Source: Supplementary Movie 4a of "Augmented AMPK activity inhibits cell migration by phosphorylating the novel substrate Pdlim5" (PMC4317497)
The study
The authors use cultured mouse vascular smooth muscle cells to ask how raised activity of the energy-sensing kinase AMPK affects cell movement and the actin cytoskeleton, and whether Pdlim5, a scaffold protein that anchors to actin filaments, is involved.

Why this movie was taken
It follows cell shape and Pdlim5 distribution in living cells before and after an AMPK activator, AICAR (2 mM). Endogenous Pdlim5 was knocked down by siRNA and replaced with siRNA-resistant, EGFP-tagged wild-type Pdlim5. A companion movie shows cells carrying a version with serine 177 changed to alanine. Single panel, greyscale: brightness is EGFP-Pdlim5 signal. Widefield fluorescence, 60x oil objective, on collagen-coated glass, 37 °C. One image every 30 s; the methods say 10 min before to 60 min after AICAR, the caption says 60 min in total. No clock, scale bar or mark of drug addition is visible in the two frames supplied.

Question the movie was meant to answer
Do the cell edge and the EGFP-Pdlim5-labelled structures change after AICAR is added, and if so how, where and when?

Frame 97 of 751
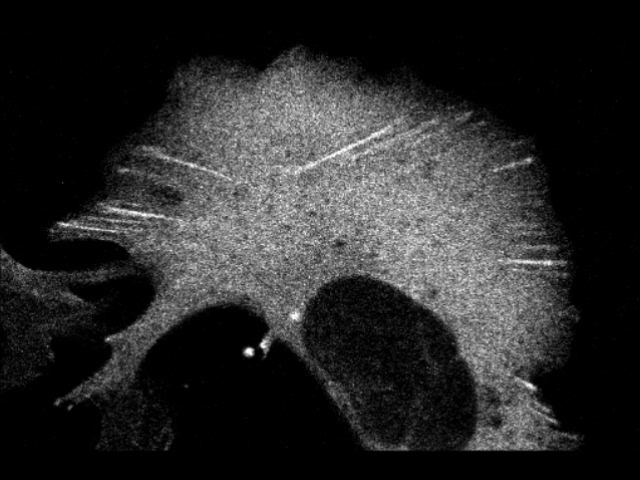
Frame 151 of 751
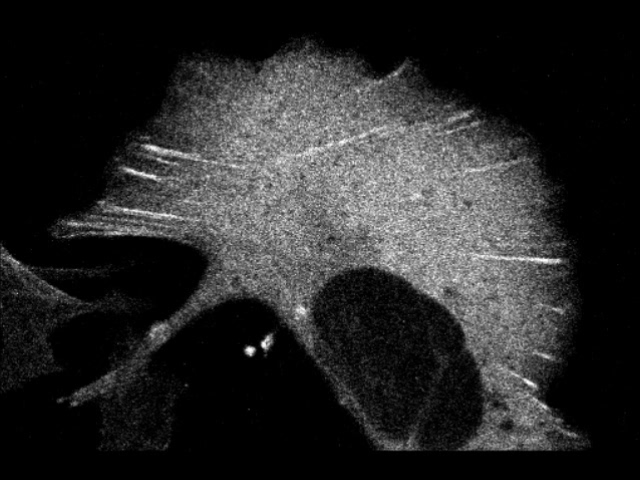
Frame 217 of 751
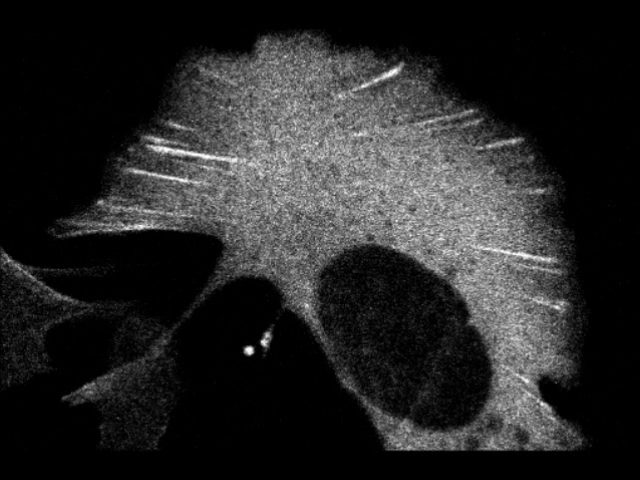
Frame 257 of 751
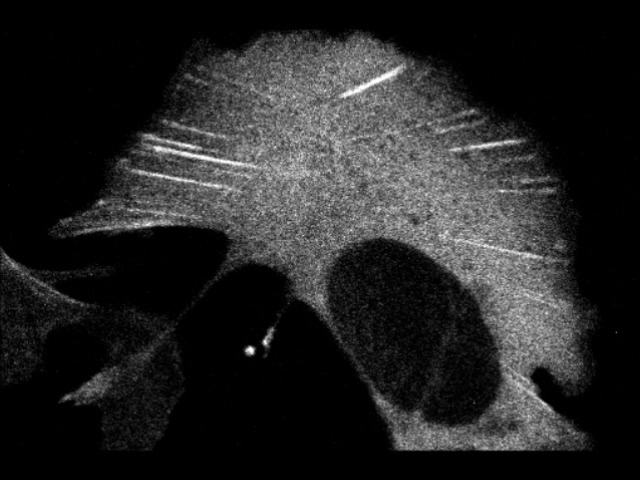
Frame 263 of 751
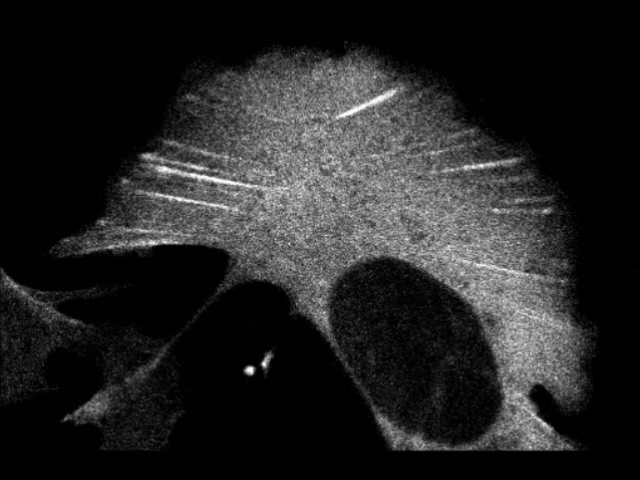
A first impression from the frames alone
Bundles appear to change anchor by merging sideways with a neighbour whose tip lies nearer the edge, and then lose their inner half. The notes describe outer ends as nearly fixed. In two episodes the inner bundle seems instead to be handed from one outer end to another. At 97-107 the main streak and a parallel streak reaching closer to the margin are separate. By 128-192 they read as one straighter line ending at the farther tip, while the original outer end is no longer distinct. At 585-659 the notch streak and its neighbour behind converge into one line that ends at the neighbour's tip. Both episodes are followed by loss of label from the inner half (213-217; 659-669). A repeated merge, re-anchor and inner-loss sequence would let a cell keep a tensed bundle while its old adhesion is left behind. It would also explain why the early streak swings forward. Bundle merging is known in other cells; the use as an anchor relay is inference.

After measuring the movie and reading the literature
One front cable joins its neighbour, then fades
In one drug-treated cell, a contractile cable near the front fused along its inner part with a neighbour fixed nearer the cell edge and then disappeared, with up to three similar but less certain cases, which looks more like one cable replacing another than a cable changing its anchor.

The tests that would show a change of anchor, adhesion, actin and force imaging, cannot be run on this movie. What can be checked is whether streaks of Pdlim5 label converge, and what happens next.

This AICAR-treated smooth-muscle cell fills its sides with long bright cables whose outer ends lie near the margin. After registration on debris fixed to the glass, one of the two reported episodes is clear. The notch streak's outer half fades where it stands, while its inner half meets the neighbour behind in a Y-shaped junction. Two ridges six pixels apart at frame 615 are three apart at 627 and one at 639. The line then ends at the neighbour's tip, and by 669-673 the old inner half has gone while the neighbour stays bright. A stage move at 609 and a brightness drop at 669 sharpen the timing, but dimming began before both and did not recover.

The other reported episode is probable. Streaks 15 pixels apart become one ridge, and inner label falls with no stage move. However, the old outer part briefly reappears and several faint streaks run in parallel. Two further candidates are weaker: the front streak joins a new tip in line rather than sideways, and the last streak breaks up as the edge retracts. The count is thus one clear and one probable of four candidates, in one cell.

Several measurements speak against an anchor relay. The outer end is not carried over. The old bundle is lost within minutes, so it is not preserved. The early forward swing starts while the streaks are separate. Inner loss also occurs in streaks that had not joined. A first automatic census missed the clear case and was discarded. A second recovered it, but not the probable one; 104 of 116 long column-tracks ended without detected convergence. Column-tracks are not independent fibres, but plain ending is the usual fate.

The better reading is ordinary turnover in which one bundle replaces another, sometimes fusing on the way. Physical linkage, tension, adhesion loss and any role of AICAR or Pdlim5 are untested. Overlap at different heights remains possible in widefield. The S177A cell has too few streaks to serve as a control.

The source paper describes inward growth of these fibres and prints joined-looking stills in Fig. 5b without comment; Figs 4 and 10 and Supplementary Fig. 11 add nothing on joining. The nearest precedent, in U2OS cells, already shows fusion of contractile bundles, retention of end adhesions and disassembly of other fibres. What is left is a small new case of a known kind.

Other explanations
(a) True anchor relay, the same tensed bundle kept on a new adhesion (about 15%). For: Y-shaped junction, neighbour bending toward it (x=455, 124>119 by 663). Against: the old bundle's inner label is gone within minutes; its outer end is not carried across; the early forward swing starts while streaks are separate (x=310, y 168>161 between 73 and 109), so merging does not explain its start.

(b) Chance alignment or overlap of independent bundles at different heights (about 15%). For: widefield, crowded parallel streaks, no height information, episode 1 not recovered by the tracker, episode 3 without convergence. Against: in episode 2 the ridges converge and largely stay together for about 4 min.

(c) Focus or stage-move artefact (about 5% for the whole, more for timing). For: the outer fall 42>7 coincides with the 603-609 stage move (background 104>131), and the end of inner loss with a background fall 95>72 at 663-669. Against: dimming began before both steps and did not recover beside a neighbour that stayed bright; episode 1 has no stage move.

(d) Loss of Pdlim5 label from actin that persists: not excluded, and could apply to any of these.

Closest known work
Nearest: PMC4714978 (Tojkander 2015; passages opened). Same: stress-fibre bundles fuse, only adhesions at the ends of the maturing bundle are used, other dorsal fibres and their adhesions vanish, and dorsal-fibre regions beyond the contractile bundle disassemble (its Fig. 8B). AMPK is part of that process. Differs: fusion is of transverse arcs in U2OS cells, Pdlim5 not imaged. Left as new: only that a front-side Pdlim5-labelled bundle can fuse side-on with a neighbour whose tip is nearer the edge before it is lost (1 clear, 1 probable case).

PMC8610420 (passages opened): Drosophila fibres add new front adhesions and lose rear parts, but by in-line addition in an epithelium.

PMC7877910 (passages opened): new cortical fibres may use an adhesion belonging to another bundle.

PMC3718327 (review, passages opened): background.

Young & Higgs 2018 on stress-fibre splitting: known only as cited in PMC7877910, not opened.

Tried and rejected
Drift as the cause of the whole pattern: rejected after debris registration. Focus or stage step as the whole cause: rejected, kept as a timing caveat for episode 2. Merging as the cause of the early swing's start: not supported. Inner loss as specific to merging: rejected. First automatic census: failed its positive control, discarded. Second census: recovers episode 2 but not episode 1, so used only as a lower bound. S177A comparison: uninformative. My first count of four equal episodes: withdrawn, since episode 3 lacks sideways convergence and episode 4 is unstable.

